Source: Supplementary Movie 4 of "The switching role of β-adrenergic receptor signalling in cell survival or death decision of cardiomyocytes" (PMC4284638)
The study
The authors combine mathematical modelling with experiments on cultured adult rat ventricular heart muscle cells to ask how the strength of β-adrenergic receptor stimulation, given as the agonist isoproterenol (ISO), bears on cell survival or death.

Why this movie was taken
It is one of a set comparing untreated cells, cells given a death-inducing agent alone, and cells given ISO first. Here primary myocytes on laminin were pre-incubated with ISO for 12 h, then given hydrogen peroxide (H2O2, 100 µM), used as an apoptosis inducer. The label in the frames reads 10 nM ISO; the caption's concentration unit is garbled, so the label is followed. Single panel, transmitted-light greyscale, automated microscope, no fluorescent marker. The authors score rod-shaped cells with intact sarcomeric structure. The printed clock runs 0:00 to 11:00, apparently hours:minutes; the caption says 5 h at 5 min intervals and the methods say 10 min intervals for 5 h, so timing is not fully certain. No scale bar.

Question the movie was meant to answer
What happens to the shape and integrity of ISO-pretreated heart muscle cells over time after H2O2 is added, and in how many cells?

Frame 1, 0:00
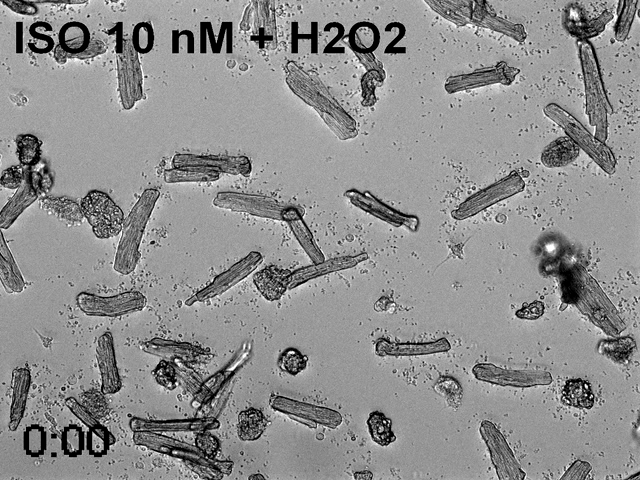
The movie follows adult rat ventricular myocytes, cells that do not divide in culture and whose rod shape depends on end-to-end myofibrils anchored to an intact membrane. In each beat, calcium entry and sarcoplasmic reticulum release drive sarcomere shortening, and ATP from densely packed mitochondria then powers calcium removal and relaxation. From other work, isoproterenol acts through β-adrenergic receptors, Gs, cAMP and PKA to strengthen this cycle. Depending on dose and duration, it can also engage survival pathways such as Akt and ERK or push cells toward calcium overload and death. H2O2 damages mitochondria and calcium handling, so a failing myocyte can hypercontract, collapsing from a rod into a round body. The experiment asks whether 12 h of 10 nM ISO changes how many rods withstand that stress.

At the start most myocytes, roughly 35 to 40 counting those cut by the edges or partly hidden, are still elongated, with crisp edges, blunt ends and lengthwise striping consistent with aligned myofibrils; cross-striations are not clearly resolved. Fifteen or more are already rounded, granular and blistered. These were probably lost during isolation or pre-incubation, so they are the baseline rather than a peroxide effect. Two small cells with thin processes are probably fibroblasts. New damage must be judged by conversion of the remaining rods.

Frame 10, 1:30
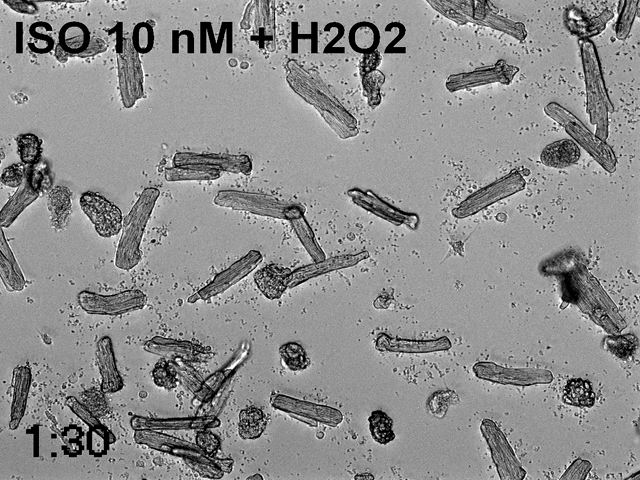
Nearly all the rods are holding their shape 90 minutes into the peroxide challenge, so their membranes and myofibrils have so far avoided wholesale contracture. The isolated rods keep nearly the same length, crisp edges and lengthwise striping. This suggests that they still have enough ATP to detach myosin from actin and keep resting calcium low, probably helped by catalase and glutathione peroxidase breaking down the H2O2. Intact shape does not rule out early mitochondrial damage.

The likely exception is an elongated myocyte beside the already curled cell under the label. It is still full length and striped at 1:10, and by 1:20 it is a shorter, dark, granular mass, as expected when calcium overload or ATP loss locks the sarcomeres into hypercontraction, though the lettering hides part of it. The change thus takes no more than ten minutes.

Elsewhere, already-dead material loses its hold: a small shrunken body near the large clustered rod drifts off, and rounded material leaves that rod's end. These are detachments, not new deaths. Protection by ISO cannot be judged without the peroxide-only cells.

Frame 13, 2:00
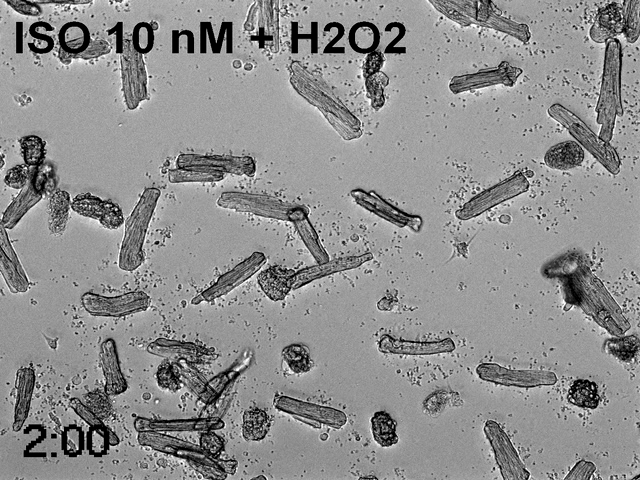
Hydrogen peroxide has still not driven a general collapse of the rods. After two hours, almost all of them keep their length, edges and lengthwise striping, so their contractile machinery and calcium control are holding beyond the first stress.

The one likely new loss is at the upper right edge. There, a bent cell with an already swollen end gathers within about ten minutes into a compact, granular body, which fits a damaged myocyte completing hypercontraction. Settling of loosely attached dead material could look similar. The rod touching it swings upright around its far end over the same step without shortening. It was probably pulled by its neighbour, and it shows weak laminin attachment rather than injury.

Near the left edge, two myocytes that were already granular turn, and the darker one narrows and develops a waist beside an unchanged rod. This probably reflects a dead cell rolling or its remnant deforming, so neither counts as a new death.

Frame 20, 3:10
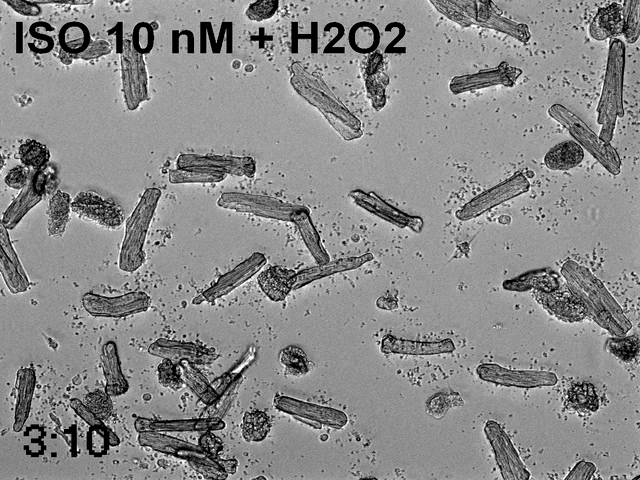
The rods are still resisting peroxide after three hours, while the cells already lost are breaking down further. Most rods keep their length, edges and striping, so ATP supply and calcium control have probably not failed across the population.

The likely new loss is at the upper edge beside the label. At 3:00 a broad, striped myocyte and a narrow, curved one lie side by side there; by 3:10 both are gone and one compact, dark body is in their place, which fits rapid hypercontraction of at least one. The edge and lettering hide part of them, so detachment plus a drifting corpse remains possible.

The large clustered rod is a survivor: around 2:50–3:00 a raised mass slides off it, exposing a blunt, intact end. The mass settles as two things, a granular corpse and a bent, smooth-edged cell that is still elongated, so the bent cell may be a living myocyte.

Several rounded cells, including the waisted one at left, turn paler and coarsely granular, probably as their membranes rupture and contents leak, though settling could contribute. One rounded cell at lower centre disappears between 2:10 and 2:20, most simply by detaching. These late changes add no new deaths.

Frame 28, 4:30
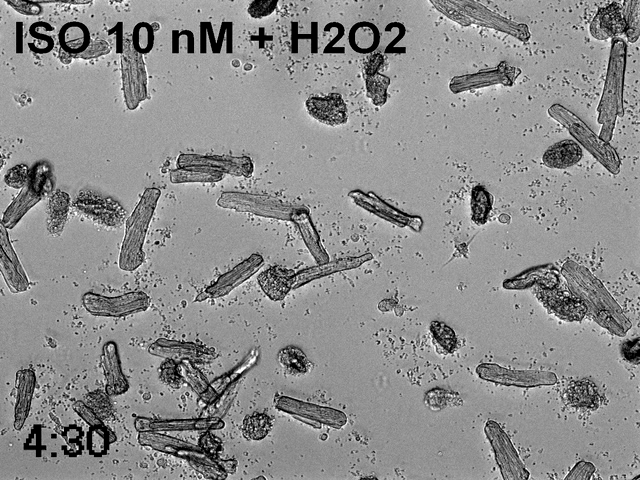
The delayed losses are now quickening: three clearly visible, isolated rods collapse in turn. The rod at lower right of centre is intact at 3:20 and a granular, blistered body by 3:30. The broad rod below the label is full length at 4:00, draws in its upper end by 4:10 and is a dense mass by 4:20. The rod above the probable fibroblast has shortened slightly, with a misshapen end, at 4:20, and is a dense, compact mass by 4:30. Each remnant lies on or beside its old footprint, so hypercontraction fits better than detachment with a drifting corpse.

Long stability followed by collapse within 10–20 minutes suggests a threshold. Probably peroxide-damaged mitochondria or calcium handling fail until ATP loss or calcium overload locks the sarcomeres short. Nearby rods stay intact, so each cell seems to reach its own limit. Shape alone cannot show whether apoptosis preceded contracture.

Most rods still survive. A rounded body in the left cluster disappears by 4:30, probably by detaching, and is not a new death.

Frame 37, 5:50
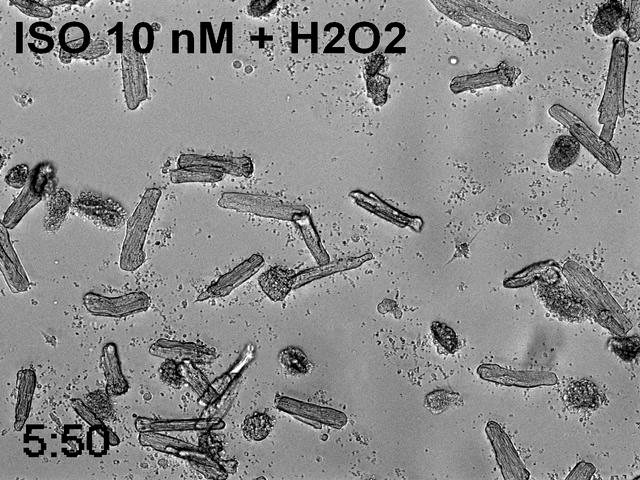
The run of collapses pauses: no further rod clearly hypercontracts over these 80 minutes, and most remaining rods keep their length, edges and lengthwise striping. The quickening I described at 4:30 was therefore a short cluster of losses, not a sustained acceleration. The survivors probably have enough antioxidant and mitochondrial reserve to maintain ATP and calcium control, and the peroxide itself may be largely consumed by now. One rod may be less sound: the one right of the label keeps its length, but its crisp striping turns granular by 5:50, perhaps because its myofibrils are losing alignment.

Two recently collapsed cells now lose their hold. The one above the probable fibroblast becomes darker and narrower by 5:10, and both it and the granular remnant below the label are gone between 5:30 and 5:50, leaving only debris where the first lay. Contracture probably tears integrin–laminin contacts, so a dead myocyte eventually floats away. Counting rounded bodies would thus underestimate deaths; loss of rods is the safer measure.

Granular bodies appear briefly at 5:10 and 5:30 where no rod was lost, so they are drifting corpses. The oval corpse beside the crossed rods merely pivots.

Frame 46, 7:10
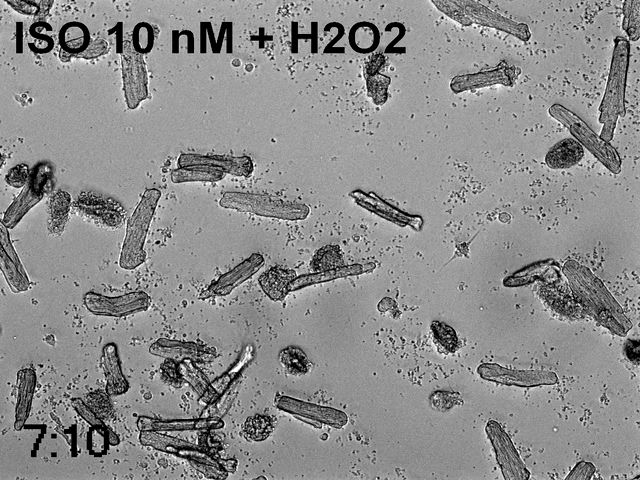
After the pause, one more myocyte reaches its limit: the short rod bridging two longer rods in the middle of the field keeps its length until 6:50, then by 7:00 is a compact, granular body at its lower end, against the lower rod. Its pale, raised upper end has gone, so hypercontraction toward the remaining contact fits better than a corpse drifting in. The lower rod tilts slightly in the same step, probably nudged or released, but neither neighbour shortens, and the upper one now shows a complete blunt end. Contact with a dying cell therefore does not immediately spread contracture here, which supports individual thresholds, probably set by each cell's ATP and calcium reserve.

Three rounded, granular corpses disappear by 6:20: one at the upper right edge, one at the top edge beside the label and one at lower right. These are detachments, not new deaths. Most rods still hold their shape and striping.

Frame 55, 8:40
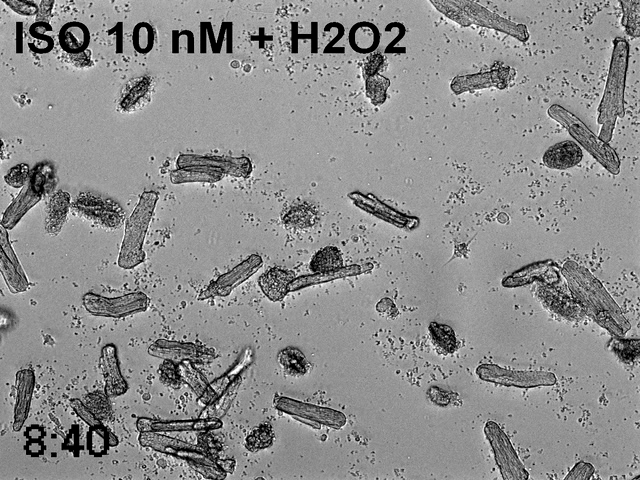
Hypercontraction resumes: two rods that had survived more than eight hours fail in the same short step. The broad rod under the label and the rod just below the paired rods both remain elongated at 8:10, yet are granular, blistered bodies within their old footprints by 8:20. Both give warning. The broad rod has drawn up its lower end and lost its striping by 8:10, and the other has shortened slightly by 8:00, probably as calcium rose or ATP fell before full contracture. That second rod is the upper neighbour of the bridging cell that died at 7:00, so it outlived the lost contact by more than an hour.

The two cells are far apart without contact, so near-simultaneous collapse need not mean one triggered the other; chance or a shared medium effect could explain it. A cell partly hidden by "ISO" is shorter by 8:20 and dark and compact by 8:30, a likely third loss.

The corpse on the thin rod darkens by 8:00, while the pale remnant at lower right swings on its remaining tether. Bodies below the label at 7:30 and over the upper-right rod at 8:20 stay for one frame, so they are drifting corpses. Most remaining rods still hold their shape, so late death remains selective.

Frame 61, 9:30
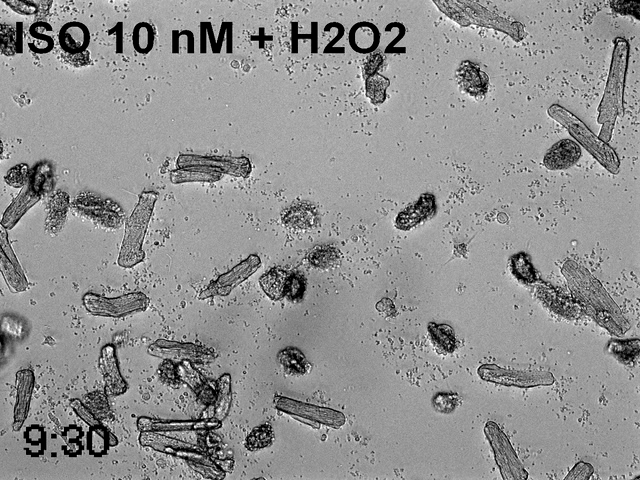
The delayed collapse sharpens into a burst: about six myocytes hypercontract within 50 minutes. The striped rod at the upper right edge is deformed at 8:40 and a dark, granular mass by 8:50. In the lower-left cluster, the raised rod is gone by 9:10 and a round, granular mass sits at its base, darkening by 9:30, so it most likely balled up there while its pale neighbour swung upright. The rod right of the label, clearly shorter by 9:00, gathers into its swollen end and is a granular ball by 9:20. The thin rod under the corpse shortens from its free end at 9:20, then is a dark lump by 9:30, as is the bent cell on the granular remnant at right. That cell was therefore alive until now. The narrow, doubled rod in mid-field is replaced by a turned, compact mass by 9:20, probably also by contracture, though a corpse drifting nearby at 9:10 could have settled there.

Rods in separate places failing together fits similar damage pushing several past their calcium or ATP limits, or a shared medium change. This weakens my 5:50 idea that survivors had enough reserve; it had probably only delayed failure.

The corpse below the label detaches by 9:00. Many other rods remain striped and full length.

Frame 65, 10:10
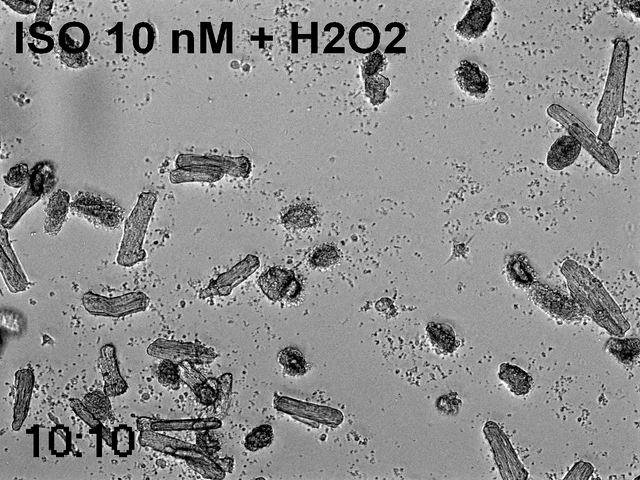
Hypercontraction continues but slows from the recent burst, with two more rods failing. The broad rod at the top edge, right of the label, is elongated at 9:30 and a dense, granular mass by 9:40. The isolated rod at lower right holds its length at 9:40, is shorter with curled, thickened ends at 9:50, and is a compact body by 10:00. That intermediate stage argues against detachment plus an arriving corpse: this cell contracts in place, probably as calcium rises or ATP falls until its cross-bridges can no longer release.

The dark body left of the probable fibroblast pivots beside another drifting corpse at 9:40, and both are gone by 9:50. These are lost contacts, not new deaths. The dark lump on the granular remnant at right flattens and develops a pale centre, probably settling or leaking contents.

Roughly twenty rods still keep their length and striping, including both crossed rods beside a dead cell, so tolerance remains uneven, but the surviving fraction is clearly falling.

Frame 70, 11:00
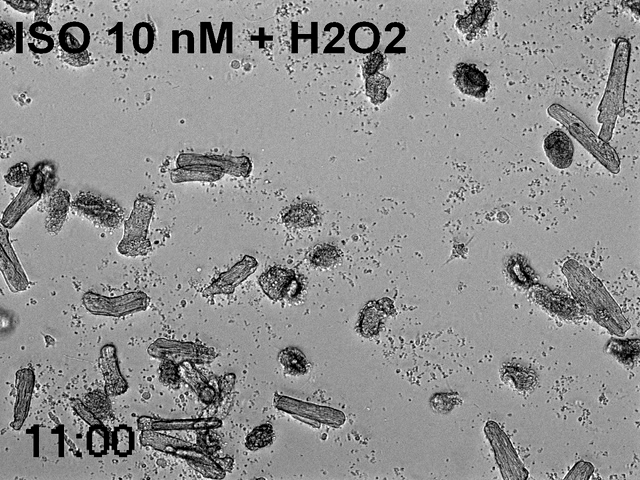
Hypercontraction nearly stops in the last 50 minutes, but one more myocyte begins to fail. The rod beside the granular corpses at left, already granular and with a swollen lower end, starts to shorten between 10:40 and 10:50 and has lost about a fifth of its length by 11:00, drawing toward that end as it becomes coarsely granular. Calcium is probably rising, or ATP falling, beyond what it can correct; full collapse is not seen.

The myocyte that balled up at lower right by 10:00 turns pale and coarsely granular between 10:20 and 10:30, probably as its membrane ruptures and contents leak. The compact corpse above it vanishes by 10:50 as a similar body appears on a nearby remnant, so it most likely detached and resettled. A corpse passing below the label at 10:40 is drifting.

About twenty myocytes end elongated, most still striped, from roughly 35 to 40. About half therefore tolerated peroxide, with most losses late and cell by cell. Whether ISO provided that tolerance requires comparison with the peroxide-only movie.

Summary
Adult ventricular myocytes remain rods while mitochondria supply ATP, calcium is cleared between beats and intact myofibrils relax. From other work, H2O2 damages mitochondria and calcium handling. When either fails, sustained calcium-driven contraction or ATP-poor rigor probably makes the cell hypercontract.

At 0:00 roughly 35 to 40 elongated cells are present, with fifteen or more already rounded. Most rods hold through 3:10, with about three likely but partly obscured losses. Three isolated rods then collapse between 3:20 and 4:30, and none clearly from then to 6:50. One fails by 7:00, three between 8:10 and 8:30 (one partly hidden), about six between 8:40 and 9:30, and two by 10:00. One rod at left is shortening but not collapsed at 11:00.

The final collapse usually takes 10–20 minutes after hours of stability, which suggests individual thresholds, although some rods lose length or striping first. Dead cells later turn pale, probably leaking contents, or detach. About twenty elongated cells remain, most still striped.

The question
After H2O2, most ISO-pretreated myocytes keep their rod shape for hours, while a growing share shortens abruptly into granular, blistered bodies. Roughly half of the initial rods remain elongated at 11:00, an estimate limited by clusters, edges and lettering. Most losses are late: about eleven of some eighteen fall between 8:10 and 10:00.

The companion movies carry the same printed clock. With peroxide alone, about half of the rods are gone by 5:50 and only a handful remain at 11:00; with 10 µM ISO before peroxide, few remain; untreated, most remain. This fits a delay of death by 10 nM ISO, but one field per condition cannot prove it. Intact sarcomeres are only inferred from lengthwise striping, and shape alone does not establish apoptosis. The clock limits the rates: the 67 distinct images would span 5.5 h at the caption's 5 min interval, half the printed time.

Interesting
1. Separated rods collapse close together around 8:20 and 9:10–9:40. Shared medium changes or similar accumulated damage could synchronise them, or chance could. Confidence is low with so few events. Test replicate wells for clustering beyond chance, with and without fresh medium or late catalase.

2. Some rods shorten slowly rather than all at once. The tapered rod left of the granular corpse in mid-field loses a quarter to a third of its length by 11:00 without balling up, and the upright rod at lower left loses about 15% within the first five hours, then holds. The rod right of the label loses its striping and then about a tenth of its length before collapsing at 9:20. Other rods do not change measurably. This could reflect slow contracture or remodelling of cell ends; it is not clearly peroxide-specific, since a few untreated rods also shorten. I am fairly sure of the shortening, but not its cause. Measure sarcomere length alongside calcium and ATP reporters, and test whether blebbistatin prevents it.

3. Contact with a dead cell does not necessarily doom a rod: the crossed rods beside a corpse persist to 11:00. In paired myocytes, hypercontracture can spread through gap junctions (PMC12325465). Here neither neighbour of the bridging rod shortens when it fails at 7:00, but the upper one shortens slightly over the next hour and fails by 8:20, and the lower one by 9:30. No immediate spread is moderately certain; a slow influence cannot be excluded. Test dye transfer and laser-injure one cell of a pair while imaging calcium.

